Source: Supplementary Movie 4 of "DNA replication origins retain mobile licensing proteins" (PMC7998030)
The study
The authors use purified budding yeast proteins, with no cells in view, to ask how the origin recognition complex (ORC) and the Mcm2-7 (MCM) helicase behave on DNA. One 21.2 kbp linear DNA carrying an artificial origin is held between two optically trapped beads and scanned by confocal microscopy.

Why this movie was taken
It is part of the analysis of MCM after loading. DNA was incubated in bulk with ORC, Cdc6 and MCM/Cdt1 in ATP for 30 min, put in the flow cell, and given a high-salt wash before imaging. Red is MCM carrying the dye JF646 on its Mcm3 subunit; the DNA itself is not labelled. The supplement says foci hold either 1 or 2 MCM, but not which is shown here. The DNA is held at 2 pN, presumably along the horizontal axis. Single panel, one frame every 0.6 s, printed clock 0.0 to 121.2 s, scale bar 500 nm.

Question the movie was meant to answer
Does MCM that remains on DNA after a high-salt wash change position over time, and if so how?

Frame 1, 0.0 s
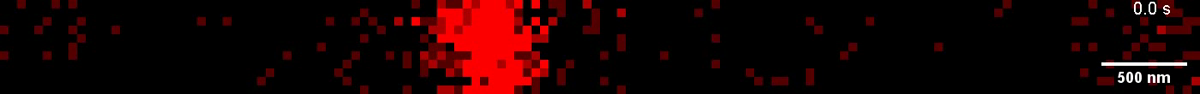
MCM that survived the high-salt wash sits at a single site on the stretched DNA. Mcm2-7 is a ring of six subunits, the motor core of the replicative helicase. From other work, ORC and Cdc6 bind origin DNA and recruit MCM/Cdt1, and the ring is then threaded around the duplex through a gate between Mcm2 and Mcm5. Two rings eventually join head to head as an inactive double hexamer, which waits for S-phase kinases and firing factors. None of those were listed here, so the MCM should not be unwinding DNA. High salt strips ORC, Cdc6 and loosely attached MCM, so what stays is probably closed around the duplex.

That grip leaves open whether the ring is fixed or can slide along the helix like a bead on a string, by thermal diffusion, and the coming two minutes test this. JF646 on Mcm3 now gives one compact, bright focus, with only scattered single-pixel counts elsewhere, so no second MCM cluster is evident in this stretch. The focus is far wider than a ring roughly 10–15 nm across because of optical blur, and its saturated display cannot separate one MCM from two. With neither ORC nor DNA labelled, I cannot say whether it sits at the origin, and one frame says nothing about movement.

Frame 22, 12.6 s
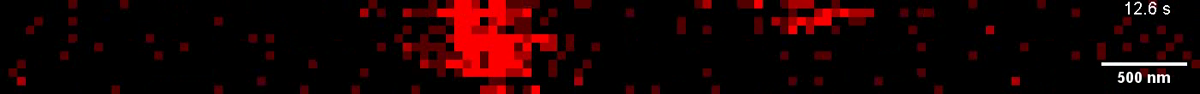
The loaded MCM stays put: over these 12.6 s the JF646-Mcm3 focus keeps the same place along the DNA to within about 100 nm, roughly 300 bp at this tension. Its ragged edge varies from scan to scan without a trend, as expected from photon noise and small sideways DNA motion. A freely sliding ring should wander further, so any diffusion here is slow. Probably the closed ring grips the duplex through many contacts with the backbone, though short excursions hidden by the blur remain possible.

A second, weak signal appears at 12.6 s nearly 2 µm away, filling only a few scan lines. The main focus persists, so this is not the whole MCM complex relocating. The likeliest source is a labelled MCM or free dye drifting briefly through the confocal spot. A molecule transiently touching the DNA, or one released from the main focus, cannot be excluded; later scans must show whether it stays.

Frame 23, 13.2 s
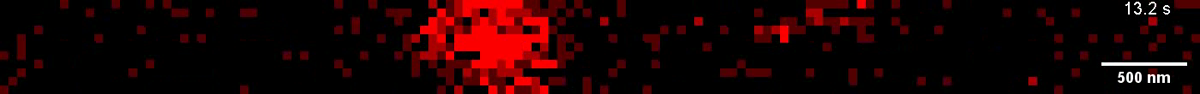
The loaded MCM holds its position for another scan. The JF646-Mcm3 focus still centres on the same stretch of DNA to within roughly 50–100 nm, and the extra counts on its flanks look like photon scatter rather than a step along the helix. A 0.6 s interval can rule out only fast sliding, so slow diffusion remains open.

The weak second signal is dimmer but still present in nearly the same region. This weakens my earlier preference for a molecule drifting through: free dye or MCM in solution should leave the confocal spot within milliseconds, not linger across successive scans. A labelled MCM loosely or briefly touching the DNA, or slow-moving debris, now seems at least as likely. Its counts fill only part of the scan height and slant across the lines, so it may be moving during the scan or lie off the DNA axis. The main focus shows no obvious loss, although saturation could hide a released MCM.

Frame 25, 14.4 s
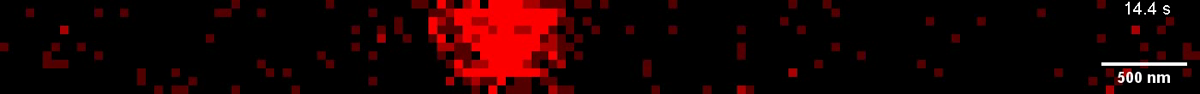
The labelled MCM spreads along the DNA for the first time: one flank of the JF646-Mcm3 focus extends outward by some 75-100 nm at 13.8 s while the opposite flank barely moves, and at 14.4 s the change is still there. The apparent centre shifts by roughly 50 nm, several times its scan-to-scan scatter so far of about 12 nm. The focus widens along the duplex, so one part of the signal has probably moved relative to the rest. That would need at least two labelled MCMs at this site, one of which slid a few hundred base pairs. A tether or trap shift should carry both flanks together. A newly arrived MCM on that flank is less likely, as the total signal hardly rises, though saturation could hide a small gain.

The second signal was still present at 13.8 s, but its counts had shifted to the edge of the scan and slightly farther from the main focus; by 14.4 s only background remains there. Leaving sideways, off the line of the DNA, suggests a slow particle, perhaps aggregated labelled protein. It lay nearly 2 µm away and was not seen to reach the MCM, so nothing shows that it caused the shift.

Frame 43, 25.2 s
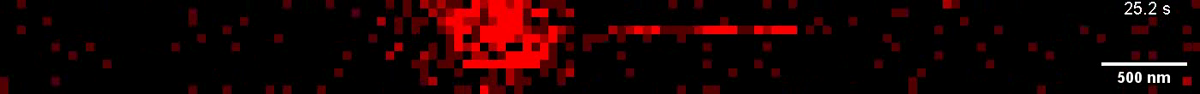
The labelled MCM keeps its broadened arrangement: over these 10.8 s the extended flank of the JF646-Mcm3 focus stays out and the opposite flank stays put, so the change at 13.8 s was a lasting one rather than flicker. The profile along the DNA is now described better by two sources some 250-300 nm apart, close to 1 kbp at this tension, than by one blurred point, and the width across the DNA has not grown to match. Two or more MCMs at neighbouring positions, each now almost still, would look like this. The overall centre shows no steady drift after the step, so any sliding is slow or intermittent, and saturation makes the separation approximate. The signal dims in single lines through the core, as at 22.2 s, without lasting loss.

At 25.2 s a streak over 1 µm long appears beside the focus, confined to one scan line. A ring sliding on the DNA should light neighbouring lines too, and a stationary molecule would not appear longer than the blurred focus. Probably a labelled protein or particle in solution crossed the beam for several milliseconds. The main focus persists, so the MCM as a whole did not relocate, though release of one complex cannot be excluded.

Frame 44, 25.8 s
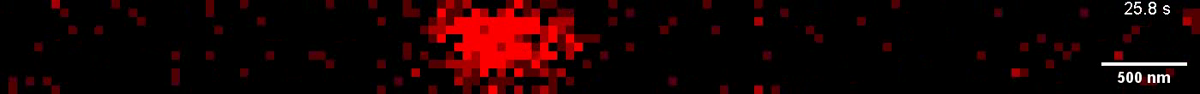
The loaded MCM remains at its site, with the JF646-Mcm3 focus centred within about 50 nm of where it was and still broad along the DNA. Its total signal barely changes from 25.2 s, and both scans lie at the lower end of the range seen so far. The sparser look at 25.2 s therefore needs no loss of MCM and no bleaching: ordinary photon noise, dye blinking or brief sideways motion of the DNA would do, although the saturated display could hide a small change. A few more counts on one flank give the focus a ragged edge, but this is within its usual scatter and is not evidence of a further slide along the duplex.

The streak beside the focus has gone within one scan, leaving only background there. That supports a labelled protein or particle crossing the beam in solution, since a second MCM ring closed around the DNA should have stayed on or near that stretch. Release of an MCM from the focus now looks less likely, but is not excluded.

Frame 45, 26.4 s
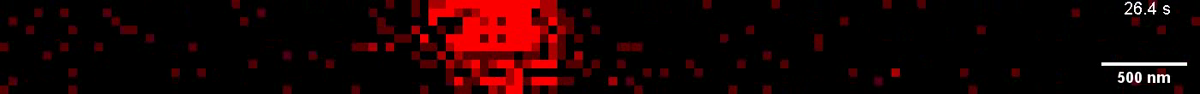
The loaded MCM keeps its site: the core of the JF646-Mcm3 focus is centred on the same stretch of DNA to within about 50 nm. The signal is stronger than in the last two scans and fills more of the scan, reaching its sideways edge. A ring threaded on the duplex can slide only along it, so sideways spread probably reflects thermal motion of the loosely stretched DNA, or simply more photons in this scan. The stronger signal argues against lasting MCM loss.

Within this scan, one line through the focus falls to low counts across almost its whole width, and the next line is partly bright again. The MCM cannot plausibly have left and returned to the same place so fast. Either JF646 blinked briefly, or the DNA swung momentarily out of the beam. Blinking of the whole focus would be surprising if several independent dyes were active, since they would rarely go dark together, but one dim line cannot tell one MCM from two.

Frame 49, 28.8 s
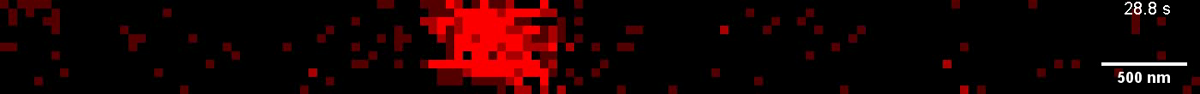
The loaded MCM stays at its site: over these 2.4 s the JF646-Mcm3 focus remains centred on the same stretch of DNA to within about 50 nm, with no steady drift either way. It is still broader along the duplex than at the start, so the MCMs that probably share this site keep their spacing, and any further sliding is hidden within the scatter.

The signal weakens along both outer edges of the scan at 28.2 s and is back by 28.8 s, so no lasting loss of MCM or dye is shown. Those outer lines pass the rim of the focus, where few photons are expected anyway, so fading there says little about its cause. At 27.6 s one line near that rim was dim between brighter neighbours, which suits a short blink, but sideways swinging of the DNA at low tension would also hit the rim first. Neither can be singled out, because saturation hides partial dimming in the core, and the MCM number stays unresolved.

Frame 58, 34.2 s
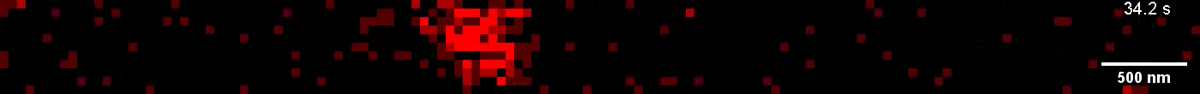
The MCM focus loses about half of its JF646-Mcm3 signal at the end of the interval, and the loss is on one side. Until 33.6 s it is as bright as before, though its extended flank has crept in slightly since 28.2 s. One scan later that flank pulls in by about 100 nm and loses most of its signal, while the opposite flank keeps most of its own.

Dimming of a single point source would weaken both flanks alike, so this asymmetry supports two or more labelled MCMs spread along the DNA, with those on the extended side going dark. The apparent centre therefore jumps by some 75-100 nm, roughly 300 bp, mainly because the balance of signal changed; an inward slide in the same scan cannot be excluded.

No other drop in the movie so far has been this large. Bleaching of JF646 or release of an MCM would both do this within a scan, and a long blink could too. Defocus or the DNA leaving the beam should have broadened or dimmed the whole focus. No detached signal appears nearby, but a released MCM would probably diffuse away unseen.

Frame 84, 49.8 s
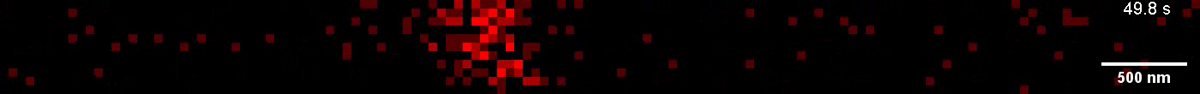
The MCM focus does not regain its former brightness: the fall at 34.2 s was the first of several, and the JF646-Mcm3 signal drops again at about 36.6 and 42.6 s before settling at a steady low level. Allowing for saturation, the final level is roughly a quarter of that before 34 s. Brief rises at 39.6 and 42.0 s reach only part of the old signal, as expected if a remaining dye blinks before going dark.

Losses in steps, lasting seconds and ending in a plateau, fit successive bleaching of JF646 dyes or release of labelled MCMs. They imply more than one active dye at the start, probably on at least two MCMs. Defocus is unlikely, because the remaining focus is narrower than before rather than blurred. Intensity alone cannot separate bleaching, which leaves the ring on the DNA unseen, from release.

The remaining signal sits near the side of the old focus that did not extend. It moves some 40 nm between 40 and 44 s and returns, so what is left is still held on the duplex, with at most a very short slide.

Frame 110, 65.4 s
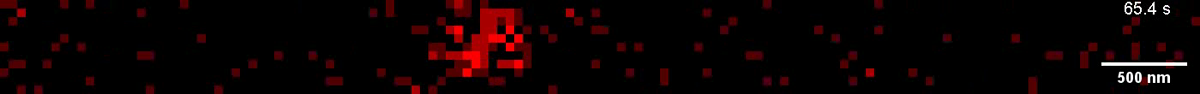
The remaining MCM holds its site at an unchanged JF646-Mcm3 level, the same since about 43 s, which strengthens lasting bleaching or release over flicker as the reason for the earlier falls. The focus is compact, no wider than its blur, and wanders by only about 50 nm, back and forth with no trend. What is left therefore behaves as one labelled unit, staying put whether its neighbours left or only went dark.

In several scans single lines through the core go nearly dark between bright ones, as at 61.8 and 63.0 s. Such gaps are far more frequent than chance would give at this brightness, and they strike the centre of the focus as well as its rim. JF646 blinking for a few tens of milliseconds fits best, and complete darkness needs very few active dyes, probably one. One dye still does not count rings: a second MCM in the same double hexamer could be unlabelled or bleached. A brief streak at 56.4 s, about 2 µm away, touches mainly one scan line and is probably a passing particle.

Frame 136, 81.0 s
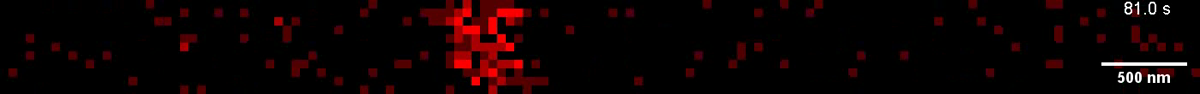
The remaining MCM makes a small excursion and comes back. From about 72.6 to 79.8 s the JF646-Mcm3 focus averages some 40 nm, roughly 130 bp, to one side, reaching 70-100 nm in single scans at 73.2 and 75.6 s, and by 81.0 s it is near its 65.4 s position. The offset persists over a dozen scans, so photon noise alone does not explain it. Thermal stretching of the tether should average out far faster than this. That leaves a short slide of the ring and back, which random diffusion can produce, or slow drift of the traps or stage; with no reference mark on the DNA the two cannot be separated.

The signal keeps its low level, with the sparse scan at 75.6 s followed by recovery at 78.6 s, so no further lasting loss of dye or MCM is shown. At 70.8 s a short streak about 1 µm away occupies one scan line, and a weaker one lies farther off at 71.4 s; both are probably passing particles, and both are absent by 73.2 s.

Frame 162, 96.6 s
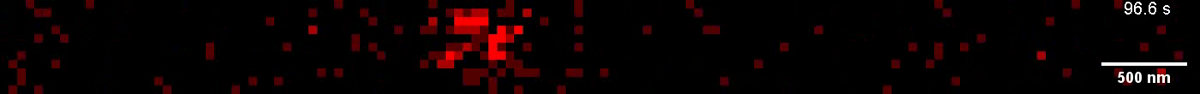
The remaining MCM still holds its site and makes a second reversible excursion: the JF646-Mcm3 focus averages about 35 nm to one side from 88.2 to 93.0 s, farthest at 90.0-91.2 s, and then returns, so no net slide accumulates. Again a short slide or slow drift of the traps or stage could do this. At 91.2 and 96.6 s, lines within one scan also centre at different places, some 100-200 nm apart. Lines are only tens of milliseconds apart, too brief for a ring this slow to slide so far. Few photons per line explain this better.

The signal varies between sparse (83.4 s) and denser (88.8 s) scans, but even the denser ones reach only about half the counts displayed before 34 s. The low plateau therefore persists, and the earlier falls remain best explained by bleaching or MCM release.

Broken counts spread over about 2 µm appear well away from the focus at 91.2 s and are gone in the next scan, probably passing labelled protein or debris rather than a second loaded MCM.

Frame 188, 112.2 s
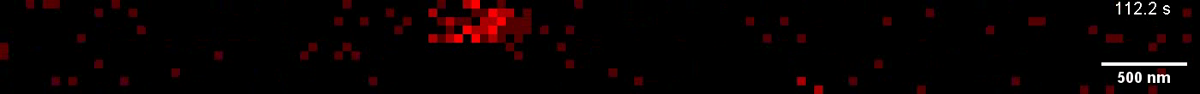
The remaining MCM holds its site to 112.2 s, but its JF646-Mcm3 signal then stops abruptly partway through a scan. Until then the focus stays centred on the same stretch of DNA to within about 50 nm, at the same low level as since about 43 s, with no partial step on the way.

At 112.2 s about five scan lines carry the usual signal, the last across nearly the full width of the focus, and the rest are almost empty. If the lines were scanned in that order, all active dye went dark within one line, roughly 50 ms. A single fall from a steady plateau to background fits one active JF646 bleaching or blinking, so the brighter focus before 34 s probably carried several active dyes. MCM release, or the DNA swinging sideways, could look the same within one scan. Only later scans can separate a blink from lasting loss; nothing suggests that the ring slid away along the duplex.

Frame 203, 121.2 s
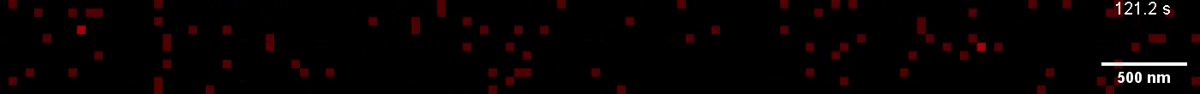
The JF646-Mcm3 signal is lost for good within this movie: the site stays at background from 112.8 to 121.2 s, with only scattered counts. Earlier single-line gaps lasted tens of milliseconds, so a blink this long is less likely. The abrupt end within one scan best fits bleaching of the last active dye, after earlier stepwise losses between 34 and 43 s.

A bleached ring would remain on the DNA unseen. MCM release, or breakage of the unlabelled DNA tether, would look the same. A slide is unlikely, because no new focus appears elsewhere, and a focus that wandered by only tens of nanometres in the previous 70 s should not leave the field within one scan. The few counts far away at 115.2 s are gone by 116.4 s.

The last visible MCM was nearly immobile on this time scale, but the broadening at 13.8 s suggests that salt-resistant MCM can make short moves along the DNA. One focus cannot show how typical either behaviour is.

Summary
Mcm2-7 is the ring-shaped core of the replicative helicase. From other work, ORC and Cdc6 load two rings around origin DNA as an inactive double hexamer, which waits for kinases and firing factors not listed here; one origin can also receive more than one double hexamer (PMC8961423). High salt strips loosely bound protein, so the surviving MCM is probably closed around the duplex.

MCM labelled with JF646 on Mcm3 occupied one stretch of DNA from 0.0 to 112.2 s. Until 13.2 s the focus was compact and still. At 13.8 s one flank moved outward by some 75-100 nm and stayed out, as if labelled MCMs had separated to about 250-300 nm. At 34.2 s most of the signal on that flank vanished, and further falls at about 36.6 and 42.6 s left roughly a quarter of the original brightness. This plateau never recovered. It ended partway through the scan at 112.2 s, most likely because the last active dye bleached. Brief signals elsewhere (12.6-13.8, 25.2, 56.4, 70.8 and 91.2 s) never settled on the DNA and were probably passing protein or debris.

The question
Does MCM left after high salt change position? Little and slowly, on this time scale. The movie answers partly. The survivor after 43 s showed no net drift for almost 70 s, with reversible excursions of about 40 nm (some 130 bp) at 72.6-79.8 and 88.2-93.0 s; its diffusion is at most about 2 × 10⁻⁵ µm²/s, roughly 2 × 10⁻⁴ kbp²/s. The one-sided broadening at 13.8 s is the best sign of movement, probably a slide of a few hundred base pairs by part of the MCM. In the paper's companion movie, taken every 120 s, foci drift by several hundred nanometres and change their spacing, so near-immobility over two minutes does not mean fixed. Without labelled DNA or ORC, the site cannot be called the origin. After 112.2 s position cannot be followed, and release is not excluded.

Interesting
1. The signal fell in steps (34.2, about 36.6, about 42.6 and 112.2 s), and the plateau blinked fully dark in single lines, as at 63.0 s. This suggests several active dyes at first and one at the end, so probably at least two labelled MCMs. I am confident that the loss is lasting, and less so of the count, because the bright focus is saturated. Unsaturated counts and varied laser power would give the number and separate bleaching from release.

2. One flank of the focus moved out at 13.8 s and went dark at 34.2 s. Two MCMs sliding apart would explain both, with moderate confidence; a new MCM arriving is the alternative. Two colours of MCM would test it. If rings can separate by hundreds of base pairs, they were not locked together as one double hexamer.

3. The survivor's excursions lasted several seconds, too long for thermal tether motion. Short slides or slow trap drift could explain them, and I cannot choose. A fixed DNA mark beside the MCM would separate the two.

